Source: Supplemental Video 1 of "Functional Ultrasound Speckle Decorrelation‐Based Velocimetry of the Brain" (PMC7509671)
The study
The authors develop an ultrasound method (vUS) that estimates blood flow velocity in the rodent brain, without injected contrast, from how fast the ultrasound signal of moving red blood cells decorrelates. They test it in simulations, in tube phantoms and in mice.

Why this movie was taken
It is the functional test in an awake, head-fixed C57BL/6 mouse imaged through a cranial window covered with a plastic film. Air puffs (3 Hz) stimulate the whiskers on one side, in repeated trials separated by rest. One coronal plane is shown. Colour gives relative blood flow velocity in % (black about 100, red to yellow higher, blue to cyan lower), over a grey image. Outlines: BF, barrel field of somatosensory cortex; PO and VPM, thalamic nuclei; LP is not spelled out in the paper. Printed text gives the stimulation state and time, 1 to 300 s; vUS images were acquired at 1 per second. The paper describes 15 s and 5 s stimulation protocols; which is shown is not certain. No scale bar.

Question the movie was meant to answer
Does blood flow velocity change with whisker stimulation, and if so where and when?

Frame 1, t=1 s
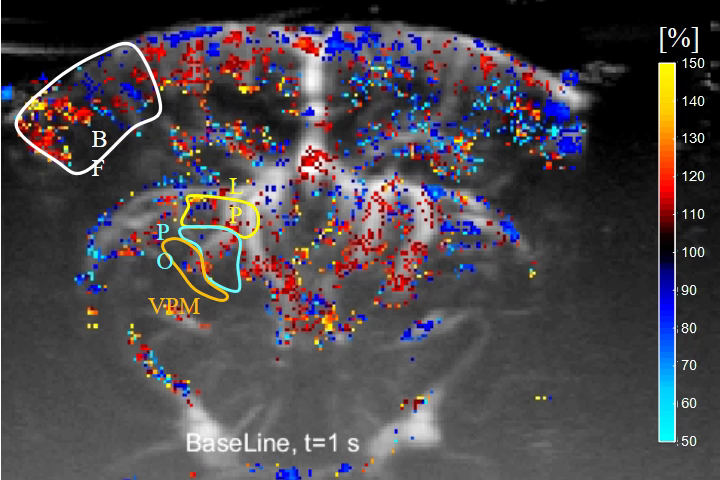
The system is the blood supply of an awake mouse's whisker pathway. Whisker signals travel through the trigeminal brainstem, cross the midline, and reach thalamic VPM and PO, which excite the barrel field (BF). The outlined hemisphere is therefore presumably opposite the puffed whiskers; LP is probably the lateral posterior nucleus, a higher-order thalamic neighbour. In other work, active neurons, interneurons and astrocytes release signals that relax arteriolar smooth muscle and capillary pericytes. The vessels dilate within a second or two, and red cells move faster through the local network. The map reports red-cell speed, so it tests for neuronal activity only indirectly, through this coupling.

At 1 s the brain is at rest, before any puff, yet flow is not steady. Each place appears to be scaled to its own resting average, so big and small vessels can be compared only by their relative change. Velocity sits above and below that reference in small, intermingled patches across both cortices, hippocampal region and thalamus. Lateral BF already holds a cluster running roughly 15–50% fast, while its medial part is mixed and the opposite lateral cortex is mostly slow. VPM shows little deviation, and PO and LP only scattered patches. Spontaneous vasomotion, arousal or small movements could contribute, as could noise in a brief estimate. A whisker response must therefore be spatially coherent, time-locked to the puffs, and stronger than this resting variation.

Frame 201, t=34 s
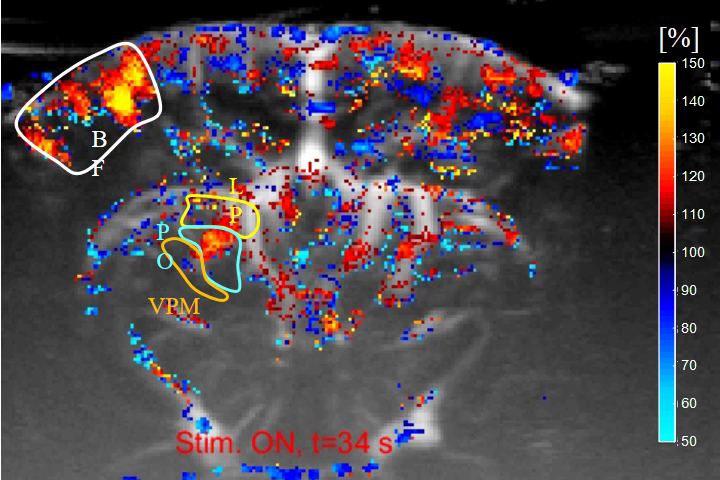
The barrel field's vessels are now delivering blood much faster, as expected if puff-driven neurons have dilated upstream arterioles. Puffs began at 31 s, and by 34 s a solid core in medial BF reaches the 150% ceiling, with smaller patches about 15–30% fast laterally. The lateral cluster seen at 1 s had broken up by 6 s, so it was resting variation; this response is larger and more coherent.

In thalamus, red cells speed up by roughly 15–30% in dorsal PO, reaching toward LP, while VPM barely changes. PO receives whisker input and, in other work, excitatory feedback from barrel cortex, although silencing that cortex in awake mice lowers PO firing only slightly (PMC8660016). A quiet VPM in this map does not mean silent neurons.

Two cautions remain. Medial BF was already up by about 3% on average at 28 s, in patches 10–20% fast, perhaps from vasomotion or spontaneous whisking. Neighbouring maps share several seconds of signal, which can also smear a puff response into the last second or two before the ON label. The opposite cortex also holds fast patches mixed with slow ones, so arousal or movement probably contributes.

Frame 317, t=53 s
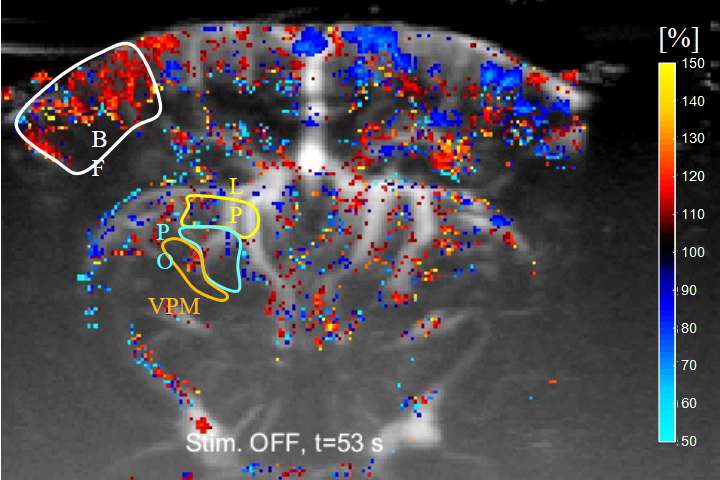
The barrel field's vessels hold their dilated state through the puffs, then let flow fall once the drive stops. By 43 s the fast core has spread across much of the upper BF and into adjacent medial cortex, probably as dilation spreads along connected arterioles or activity recruits neighbouring columns. Flow is still high at 46 s, just after stimulation turns off, weaker at 49 s, and mostly 10–20% fast by 53 s. This lag fits smooth muscle regaining tone as dilating signals clear, though temporal averaging would also prolong it. The puffs lasted from 31 to 45 s, so this is the 15 s protocol.

PO follows the same course but empties sooner: its fast patch, joined by LP, persists to 46 s and is nearly gone by 53 s. VPM stays quiet.

The opposite cortex and midline thalamus also sped up around 43–46 s, then parts of that cortex fell to about 70–90%. Arousal or movement probably adds this widespread component, so BF and PO stand out by their coherence and strength.

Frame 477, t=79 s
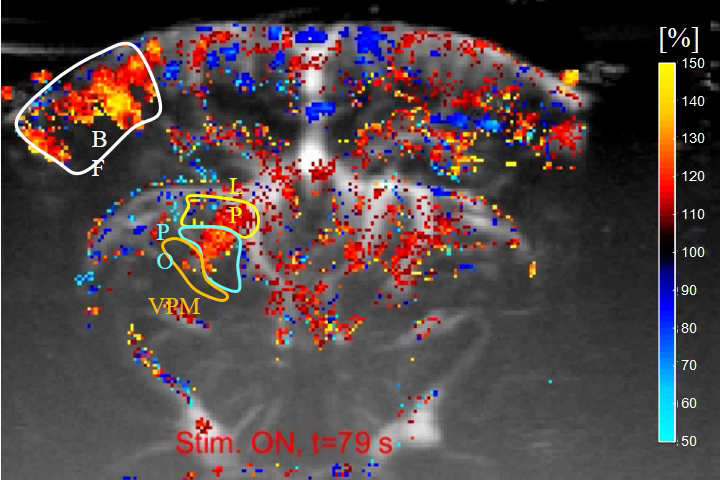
Barrel-field vessels have regained their resting tone and then dilated again to a second bout of puffs, so the response is repeatable and tied to the stimulus. BF's remaining fast flow breaks up by 57–61 s. The response core then settles within about 2% of reference, with only small slow patches near BF's medial edge, so this first bout leaves no clear undershoot. The opposite upper cortex does slow, by about 5–6% on average and to 70–80% in patches, which fits lower arousal or vasomotion rather than a whisker effect.

At 74 s, still off, BF has only small fast patches. Puffs start at 76 s, and by 79 s its medial core again approaches 150% and lateral BF also speeds up. Dilation and red-cell acceleration therefore develop within about three seconds. BF and PO reach half of their rise together, near 78 s, so neither visibly leads.

PO accelerates again by about 20–30%, continuous with medial LP, while most of VPM stays quiet. A faint PO rise at 74 s precedes the puffs. Flow also quickens in the opposite cortex and thalamus, so an arousal or movement component probably recurs.

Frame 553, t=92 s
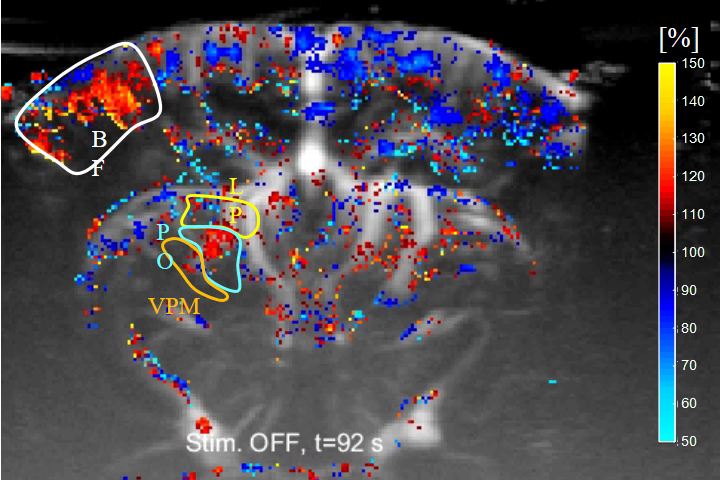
The widespread part of the response now separates from the whisker-specific part. Through 85 s, red cells run fast in BF, PO, the opposite cortex, the opposite hippocampal region and the opposite thalamus. From 88 s the flow outside the whisker pathway fades, and by 90 s, with puffs still on, much of the opposite cortex and hippocampal region has lost its acceleration. By 92 s, just after the puffs stop, many vessels there run at about 70–90%, while BF still holds a core roughly 15–30% fast.

A surge this widespread that wanes before the stimulus ends could reflect arousal or movement that habituates. It could also include a weaker response to the puffs themselves: in awake head-fixed mice, puffs to the same-side whiskers and even the sound raise blood volume in barrel cortex (PMC7758068). The later slowing could then be constriction as arousal falls, or a swing of vasomotion.

BF itself peaks around 81–83 s near the 150% ceiling and eases by 90 s, perhaps through neuronal adaptation plus loss of the shared component. PO holds about 20–30% to 90 s, then shrinks to a small patch by 92 s as LP clears, again emptying sooner than BF. VPM stays quiet.

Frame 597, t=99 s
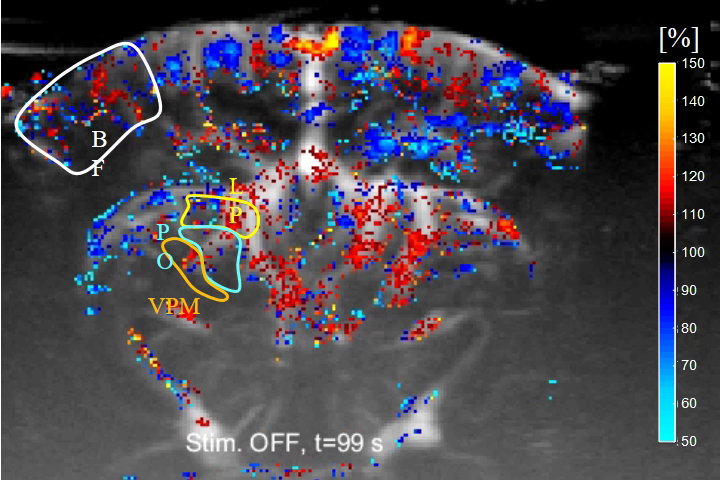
Barrel-field arterioles are probably regaining tone now that the whisker drive has ended, and the local flow response dies away. BF keeps a core roughly 15–30% fast through 94 s; it thins by 96 s and by 99 s is scattered small patches, some slow. PO's remaining fast patch is gone by about 94 s, so for a second bout thalamic flow recovers several seconds before cortical flow. This could reflect shorter-lived neuronal activity or different vascular dynamics.

A separate event then begins without puffs. Between 96 and 98 s, red cells speed up by roughly 10–20% along large vessels of the opposite and midline thalamus, and weakly in medial LP, while PO and VPM stay mostly quiet. Flow at the dorsal midline, probably near the sagittal sinus, also swings from slow to over 130%. The opposite hippocampal region stays at about 70–90%, so this is not a uniform brain-wide surge. Spontaneous arousal, movement or vasomotion could drive it; its location and timing argue against a whisker response.

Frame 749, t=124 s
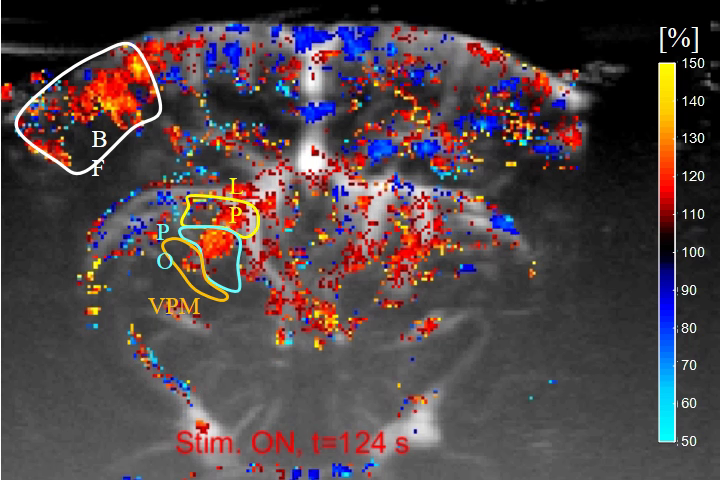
Barrel-field vessels swing from a post-stimulus low to a third dilation, and this time PO's blood flow visibly starts rising first. From 103 to 115 s, red cells in medial BF, where the response core had been, run about 10–20% slow in patches. This dip is clearer than anything after the first bout, but both upper cortices slow too, so it may be undershoot, lower arousal or vasomotion. PO shows no comparable dip.

At 120 s, still labelled off, PO already holds a compact patch about 20–30% fast while BF remains mixed. By 124 s, with puffs on since 121 s, BF's core runs 20–50% fast and PO's patch joins medial LP; VPM stays mostly quiet.

PO's early rise begins about four seconds before the puffs, too early for overlap between neighbouring maps to explain all of it. The matching part of the opposite thalamus climbs in step with it, so a shared drift, arousal or anticipation of regularly spaced puffs is more likely than a whisker response. In awake mice PO and LP firing tracks whisking and pupil size even when somatosensory cortex is silenced (PMC8660016). The lead therefore says nothing about whether thalamus drives cortex or the reverse. BF's rise is also harder to time because it starts from below reference.

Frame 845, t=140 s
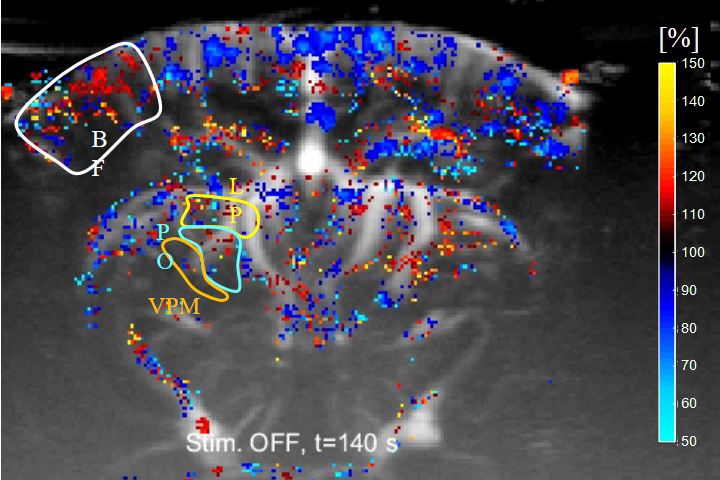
The whisker pathway's vessels sustain a third dilation through the puffs, then lose it within seconds. BF's medial core runs about 20–45% fast from 127 to 134 s, spreading into adjoining cortex. PO, which rose first, keeps climbing to roughly 30–45% near 132 s, its strongest response yet. This slow ramp suggests that PO's drive does not adapt much during the bout, perhaps because cortical feedback adds to its brainstem input. VPM again shows only scattered change.

At 137 s, just after the puffs stop, PO keeps a patch about 10–20% fast and LP has largely cleared. By 140 s PO is near baseline while BF retains patches about 10–15% fast, so PO recovers sooner for a third time.

The opposite cortex and hippocampal region again begin slowing by 134 s, before the puffs end, then reach about 70–90%. Slowing beside BF could suggest diverted blood, but its presence in both hemispheres favours falling arousal or vasomotion.

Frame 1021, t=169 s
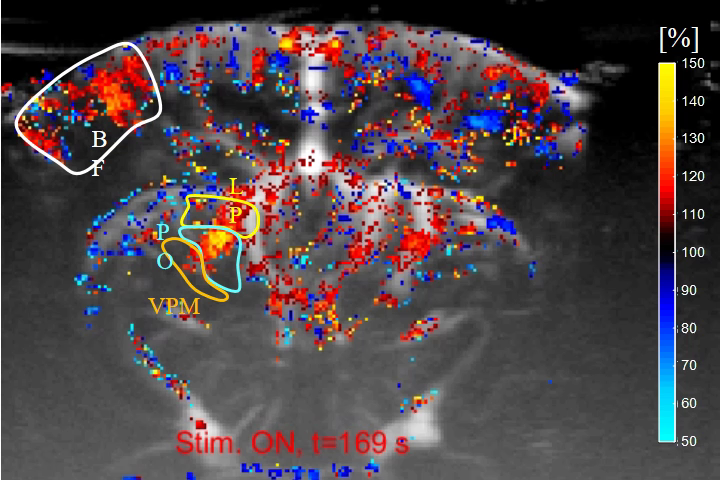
Thalamic vessels first speed up without puffs, then the whisker pathway responds for a fourth time. BF's leftover acceleration is gone by 150 s, and its medial vessels run partly slow through 164 s. Over the same period, red cells quicken by roughly 10–25% in midline and opposite thalamus and in medial LP and PO, strongest at 150–154 s and weaker by 164 s. Much of the upper cortex is slow at 159–164 s, so thalamic and cortical flow can drift apart, perhaps through regional arousal circuits or separate arterial supplies. In awake mice, PO and LP neurons both follow whisking and pupil dilation as a shared state signal (PMC8660016), which would suit a bilateral rise that includes LP.

A small fast PO patch persists at 164 s, still off, so PO enters this bout already slightly raised.

By 169 s, with puffs on since 166 s, BF's core is about 15–35% fast and PO's reaches roughly 30–45%, continuous with medial LP. The opposite thalamus rises less, so whisker drive probably adds to a shared component. VPM shows only scattered acceleration near PO.

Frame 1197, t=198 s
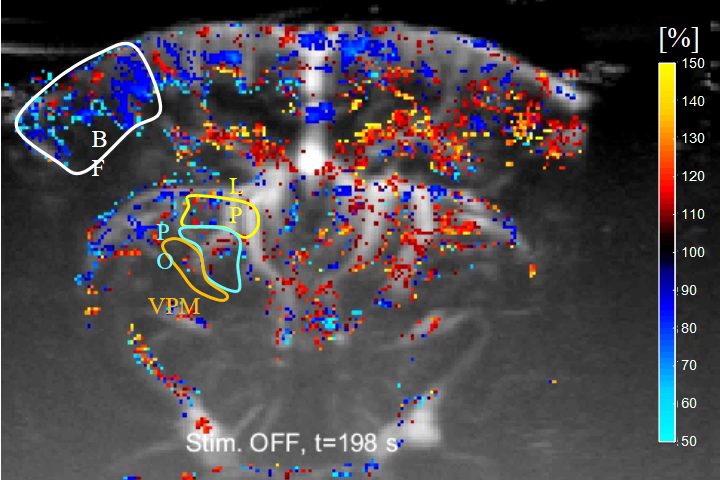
The whisker pathway completes a fourth dilation, and this time a low tail of fast flow lasts longer in PO than in the barrel field. Red cells in BF's core run about 30–50% fast at 173–179 s. The opposite upper and lateral cortex quickens with it until about 177 s, then turns, reaching about 70–90% in many patches by 180–183 s while BF is still fast. BF's response therefore outlasts the shared cortical surge. PO also stays about 20–40% fast through the puffs; VPM remains mostly quiet.

At 183 s, with puffs off, both regions are fading and PO has fallen to half of its peak at least as early as BF. By 188 s BF keeps only scattered fast patches, yet PO and medial LP still hold about 10–25%, clearing by 193 s. The thalamic acceleration seen before this bout may have prolonged that tail.

By 198 s medial BF runs about 10–20% slow as the opposite lateral cortex and both hippocampal regions quicken. That contrast favours a local undershoot, probably arterioles overshooting their resting tone, although the dorsal midline cortex is also slow, so vasomotion remains possible.

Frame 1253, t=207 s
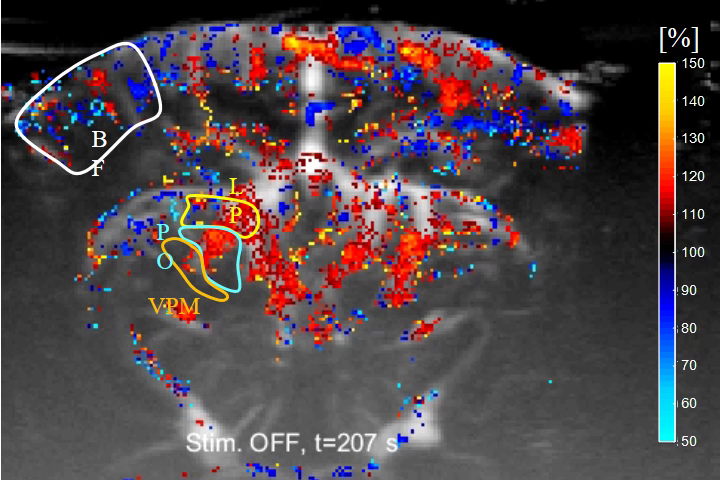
Thalamic vessels on both sides quicken together without puffs, while the barrel field only climbs back from its low. Through 201 s, PO and LP are near baseline. Scattered acceleration then gathers in the midline and opposite thalamus around 204 s, and by 206–207 s red cells run roughly 10–25% fast there, in medial LP and in a compact PO patch. VPM stays mostly quiet.

BF's slow medial core persists to about 204 s, then shrinks without turning clearly fast. A whisker-driven response should engage BF too, so the surge more likely reflects arousal, movement or a vasomotor swing. Earlier bouts came about 45 s apart, so puffs are probably due within seconds and anticipation is possible, but the unprompted surge at 96–98 s shows that it isn't required.

Flow at the dorsal midline and in patches of opposite cortex also switches from slow to fast by 206–207 s, as the opposite hippocampal region loses its acceleration. These territories are therefore not moving as one.

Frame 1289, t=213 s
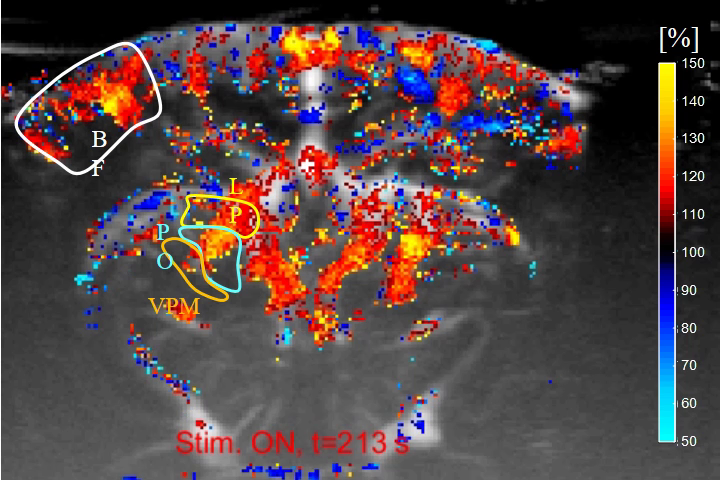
The barrel field enters a fifth dilation, this time on top of a thalamic surge already under way. Red cells in BF's medial core go from mixed at 207 s to a compact patch about 15–30% fast by 210 s, still labelled off. With puffs on from 211 s, the core approaches 150% by 213 s, spreading laterally and replacing the slow medial edge, probably as more arterioles relax.

Whisker-evoked dilation cannot precede the puffs. Fine detail in the resting maps persists for about five seconds before it is lost, so each map probably pools several seconds of signal, and BF's lead of one or two seconds is what that would produce. Anticipatory arousal or whisking could contribute. The thalamic surge began about seven seconds before the puffs, so averaging cannot explain it.

PO strengthens to about 20–40%, continuous with medial LP, while VPM stays mostly quiet. The opposite thalamus strengthens similarly, so much of PO's rise may be shared. Yet patches of opposite upper cortex weaken after 211 s and hippocampal vessels lateral to LP slow to about 80–90%, leaving BF's growth the most whisker-specific change.

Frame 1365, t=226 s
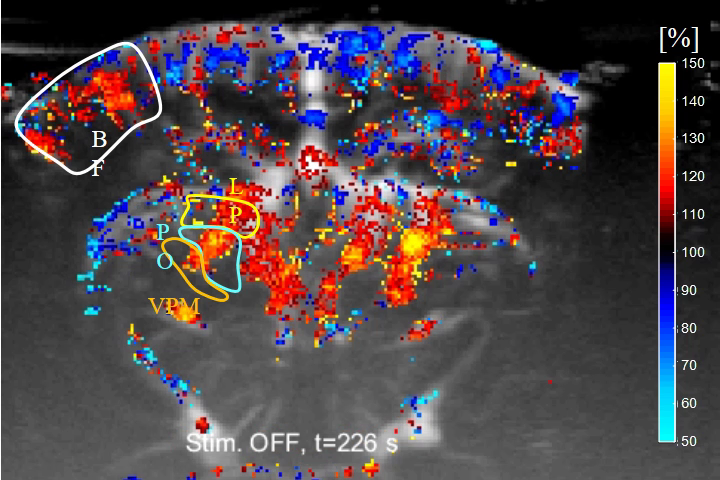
The barrel field's vessels hold their dilation through the puffs while the rest of the dorsal cortex loses its acceleration. BF's core eases from its early peak near 150% by 217 s, recovers to about 20–40% at 220–224 s, then fades at 226 s, just after the puffs stop. Meanwhile the fast dorsal midline falls back and turns slow by 224–226 s. Both upper cortices return to about reference, and slow patches at 70–90% occupy roughly a fifth to a quarter of them by 226 s. Local neurovascular drive therefore seems to sustain BF after the shared cortical surge wanes, perhaps with falling arousal.

Thalamic vessels do the opposite. PO climbs to roughly 30–45% by 220–224 s and weakens slightly at 226 s, while a focus in the opposite thalamus reaches the 150% ceiling at 222–224 s and is only beginning to ease at 226 s. This bilateral gain limits how much of PO's rise can be credited to whisker input; separate arterial supply or arousal circuits may contribute. VPM stays mostly quiet, although red cells quicken sharply in a small patch just below it, possibly a vessel outside the nucleus.

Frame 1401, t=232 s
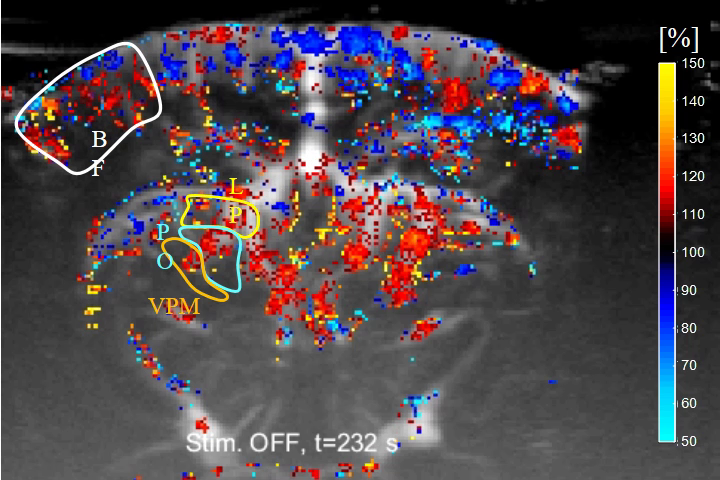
The whisker pathway's vessels are losing their fifth dilation, with the barrel field fading first. BF's core drops from about 20-35% fast to roughly 10-20% by 228-229 s, probably as arterioles regain tone, and is scattered remnants by 232 s with no clear undershoot yet. PO keeps a compact patch about 15-25% fast to 230 s, then breaks up by 232 s as LP thins. As in the fourth bout, PO outlasts BF after thalamic flow was already raised beforehand, so a lingering shared component probably prolongs it.

The opposite thalamus supports this: its focus falls from the 150% ceiling but still runs about 20-30% fast at 232 s. Both thalami decline together, so PO's fall alone doesn't isolate whisker drive. The small patch below VPM fades too, while VPM stays quiet.

Red cells in the opposite hippocampal region slow to about 60-80% from 228 s, while slow flow lateral to LP recovers toward baseline. This asymmetry argues against a single brain-wide arousal drop; regional vasomotion could contribute.

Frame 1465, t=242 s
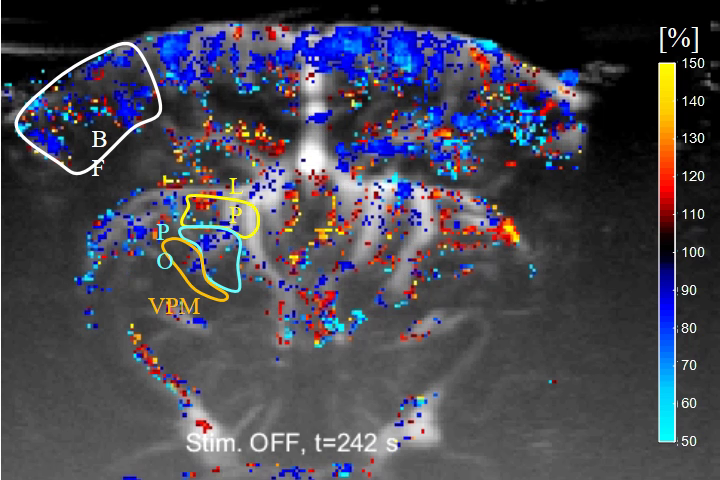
The vessels now give up the last of the shared thalamic surge, and cortical flow swings below its reference. PO and medial LP lose their remaining fast flow by about 237 s, while the large vessels of the opposite thalamus still carry fast patches then and near baseline only by 239-240 s. The side without a presumed whisker drive thus recovers last, which again suggests that arousal or vasomotion sustained much of the late thalamic flow. By 242 s upper PO and lateral LP hold small patches about 10-20% slow, a mild dip not seen after the first bouts.

BF's fast remnants give way to medial patches about 10-20% slow by 239-242 s, so a post-bout low does follow. It is not clearly a local undershoot: the dorsal cortex of both hemispheres eases toward mixed flow near 237 s, then slows to about 70-85% by 242 s. That rebound and second fall look more like a slow vasomotor or arousal swing than arterioles simply regaining tone.

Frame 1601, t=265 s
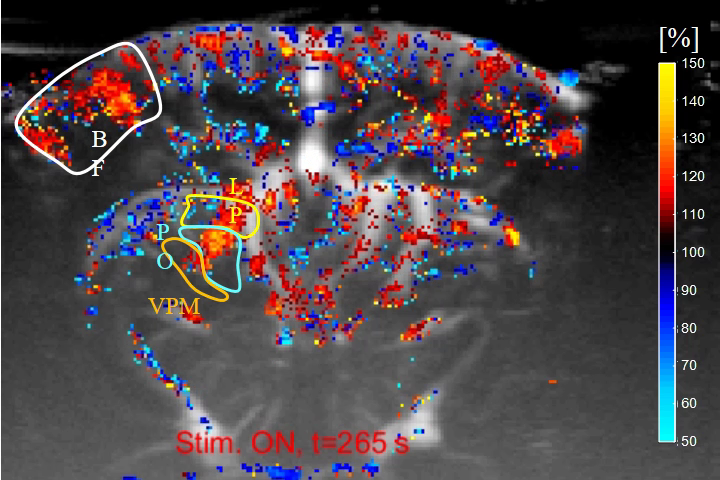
The whisker pathway enters a sixth dilation, this time from a quiet thalamus and a slow cortex, which makes PO's share of the response clearer. Through 253 s, medial BF and many patches of both dorsal cortices run about 10–30% slow, while PO and LP stay near baseline. Puffs start at 256 s. At 257 s PO holds a small patch about 10–15% fast while BF is still mixed. By 261–265 s BF's core runs about 20–35% fast and PO reaches roughly 20–40%, continuous with medial LP.

PO only appears to lead. BF's vessels are already speeding up by 254–256 s, but from below reference, so they look merely neutral at 257 s; BF is halfway through its rise at about 259 s and PO at 260 s. The opposite thalamus gains only scattered 10–15% acceleration, so this PO rise is more lateralized than in the fifth bout and is probably whisker-driven. VPM stays mostly quiet.

The opposite hippocampal region and lateral cortex climb back toward reference before the ON label and become fast only after about 258–260 s, and the dorsal midline follows by 261 s. Arousal or vasomotion probably adds a shared component again, though part of it could be a weaker response to the puffs.

